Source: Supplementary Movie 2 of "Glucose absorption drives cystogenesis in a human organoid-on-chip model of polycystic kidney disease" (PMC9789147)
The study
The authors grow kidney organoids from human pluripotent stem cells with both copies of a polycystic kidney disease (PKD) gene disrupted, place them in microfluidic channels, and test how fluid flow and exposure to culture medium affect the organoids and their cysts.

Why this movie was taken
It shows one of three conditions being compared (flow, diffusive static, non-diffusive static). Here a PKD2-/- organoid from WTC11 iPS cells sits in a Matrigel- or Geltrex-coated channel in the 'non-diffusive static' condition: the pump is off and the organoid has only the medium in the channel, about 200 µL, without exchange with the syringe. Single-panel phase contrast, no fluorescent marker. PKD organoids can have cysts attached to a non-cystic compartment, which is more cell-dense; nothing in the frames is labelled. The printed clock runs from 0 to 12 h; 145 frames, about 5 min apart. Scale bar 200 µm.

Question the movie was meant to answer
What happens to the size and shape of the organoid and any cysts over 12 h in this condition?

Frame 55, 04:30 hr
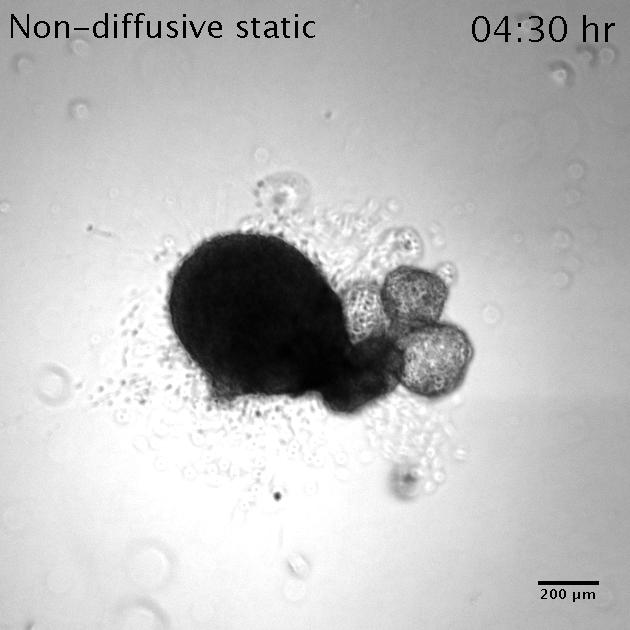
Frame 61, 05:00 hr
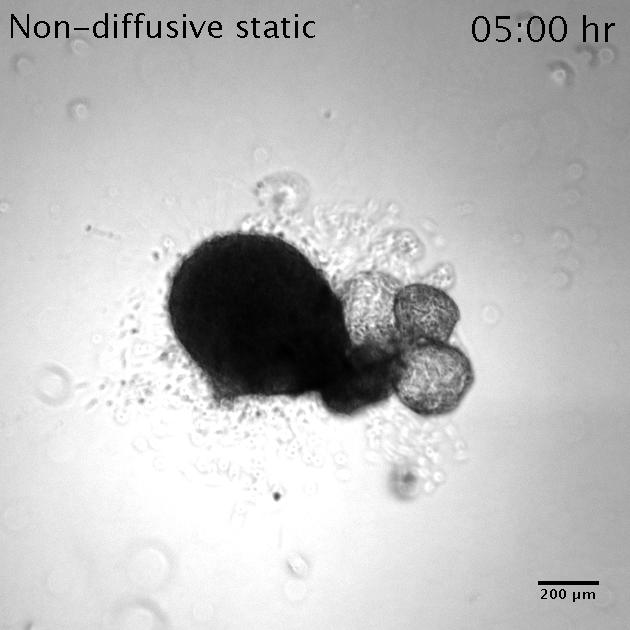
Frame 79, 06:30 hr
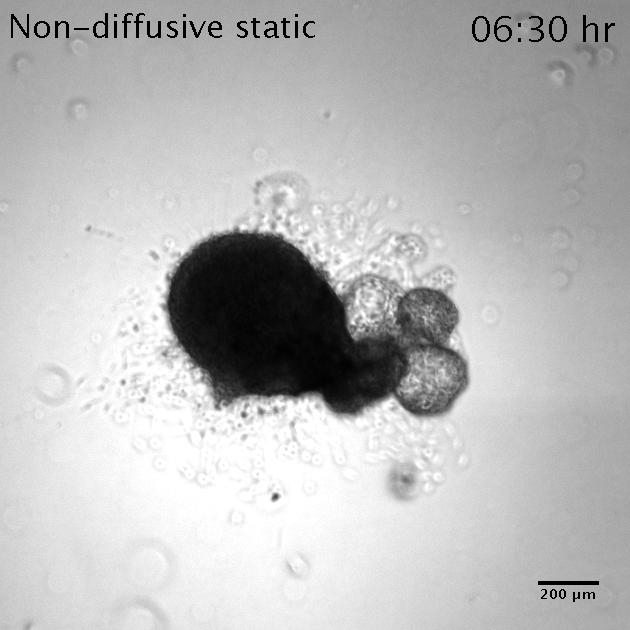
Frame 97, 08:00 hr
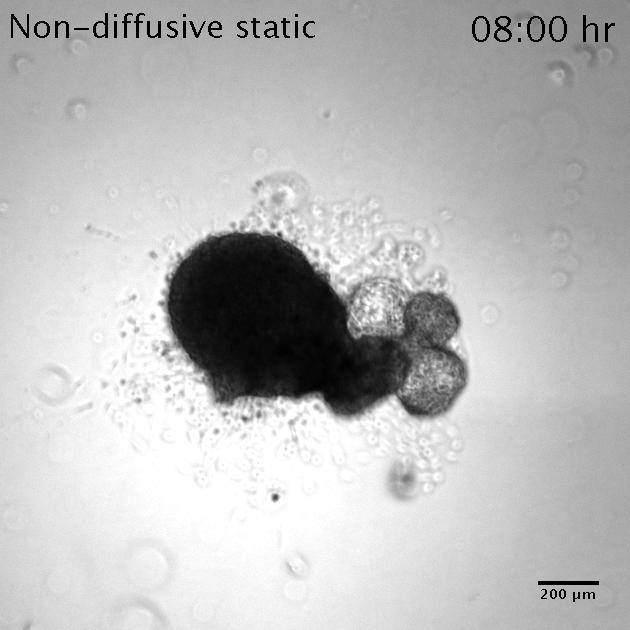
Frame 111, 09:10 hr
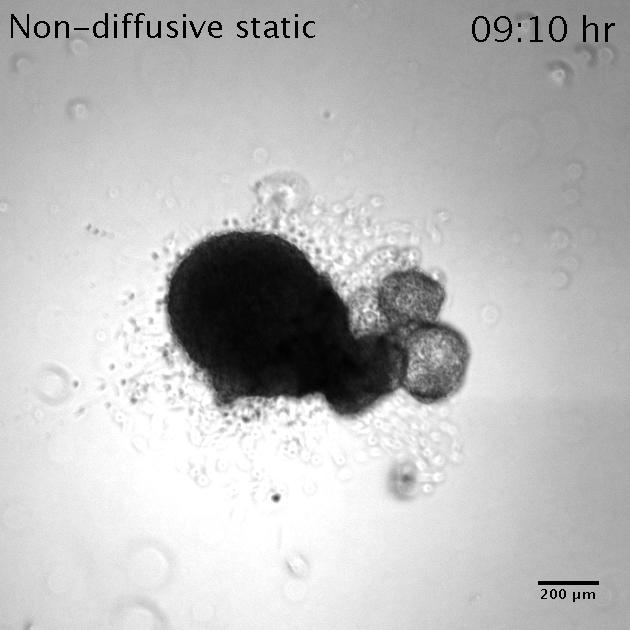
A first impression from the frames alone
The third cyst seems not to come back when its cover moves aside late in the movie, so it may have deflated. Seen: at 04:30 (frame 55) the upper cyst lies over the outer side of this compartment, yet a broad translucent rounded wall still shows between it and the body. At 12:00 (frame 145) the upper cyst has swung back to a roughly similar place, but only small translucent outlines remain in that gap and much of the broad dome is missing. The compartment was still clear and rounded near 08:00-08:50 and partly visible at 09:15. The notes call it mostly hidden; this matched-position comparison suggests loss of the compartment itself as well as overlap. Inference: it may have leaked or collapsed around the 09:10-09:55 lurches, or been pulled under the lobe, which covers more of its foot by then. A mechanical tear during a swing would tie the motion to fluid loss.

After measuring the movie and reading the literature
Third cyst is smaller but not lost
A thin-walled third cyst on one polycystic kidney organoid looks as if it vanishes late in the film, but part of its wall is still there at 12 hours: it had been getting smaller in outline since about 2.5 hours, and a neighbouring cyst covers much of what remains.

What cannot be tested comes first: with one plane and no dye, volume, leak and tear are all out of reach. The case is one compartment in one organoid.

This organoid carries two dark-rimmed outer cysts and a third, paler dome against its dense body. The first reader compared 04:30 with 12:00, saw that much of the dome was missing, and suggested it tore or leaked when the cysts lurched at 09:10-09:55.

The difference is real, but the comparison is not like for like. At 04:30 the upper cyst leaves 38-40 px (125-130 um) of the dome uncovered; at 12:00 it leaves 22-27 px. The better match is frame 113 (09:20), with 23-26 px uncovered. Side by side the two frames show a similar piece of wall, and at 12:00 an arched rim still passes under the upper cyst. Wall texture in a fixed strip is not reduced. So the compartment has not vanished.

It has become smaller in outline, and most of that came earlier. Its exposed rim fits a circle about 270 um wide at 02:30, 215 um at 05:00 and 190-220 um at 08:00. At the start of the film the same dome is largely covered and then emerges whole, so covering is enough to hide it.

Some measurements go the other way. The shoulder nearest the body drops about 8 px faster than before during frames 109-118. The neighbouring columns do not move through frame 114, which fits a push by the passing cyst, but a partial leak under the cover remains possible. In the last frames the automatic edge is ambiguous and no stronger than the sharpest background edges, so the late rim rests on its arch shape. The strip is also brighter late, for reasons unknown.

A plain shrinkage looks different: in the diffusive static movie the traced outline drops 7% and then 16% in two 5-minute steps and then regrows. None of the three other movies opened shows a cyst lost in a swing, and none repeats this condition.

The cause of the slow decrease is inferred. Fluid loss is somewhat favoured; turning or sinking beneath the advancing lobe is the main rival, since that border rises about 13 px.

The paper shows what looks like this organoid in Fig. 2b and, in Fig. 2g, plots three static cysts shrinking from about 2 h, without saying whether this compartment is among them. It reserves rupture-like constriction for flow. Searches returned no cyst torn by a neighbour. Low interest: overlap plus a slow decrease of a kind already plotted.

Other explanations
1. Mechanical tear or rapid leak during the swing (about 7%). For: faster shoulder drop in frames 109-118. Against: the adjacent columns 359-366 stay at row 285 through frame 114; wall and exposed width are the same at frames 113 and 145. A partial leak under the cover is not excluded. For comparison, the Movie 3 shrinkage takes 7% then 16% off the traced organoid outline in two 5-min steps.

2. Turning or sinking under body and lobe without volume loss (about 35% as main cause of the slow decrease). For: lower border rises about 13 px as the lobe advances; the upper cyst's outline also changes with swings. Against: top, width and lower border close in together while the dome stays rounded. Not excluded.

3. Upper cyst pushing the dome aside (a contributor, about 50%). For: exposed width goes 48, 40, 46 px over frames 54-58 and recovers; would explain the shoulder drop. Against: cannot explain the trend over hours while that cyst lay to the right.

4. Drift, focus or splice artefact (under 5%). Against: background stable to 2 px. A focus change inside the late strip is not excluded (brighter).

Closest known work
PMC9789147 (source paper, passages and Figs 1-2 opened): nearest. Same: some cysts in the non-diffusive static condition shrink gradually over hours; sudden constriction attributed to rupture is described under flow. Different: nothing found on 5-12 h or on this compartment. Left as new: only a descriptive detail of one cyst.

PMC12238380 (opened at 'collapse'): epiblast lumens collapse on fluid injection, an imposed change; loosely related.

PMC12807866 (abstract only): raised permeability lowers lumen pressure in pancreatic organoids; different tissue.

PMC8460836 (abstract only): lumen shape in MDCK spheroids; different question.

No retrieved title or opening described a cyst torn by its neighbour's swing.

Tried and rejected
Circle fits at frames 70, 79, 107, 110, 112, 144 and 145 locked on to wrong edges; the fit at 24 left out part of the dome; none is used. Automatic widths at rows 298-306 were unreliable beside dark neighbours. Row 320 edges jumped to wall texture. The top trace in columns 368-376 followed background over about frames 40-60. Extrapolating the top edge to frame 145 was first treated as a strong test; the re-run showed the late edge is ambiguous, so it is no longer relied on. Volume was not calculated: depth unknown.

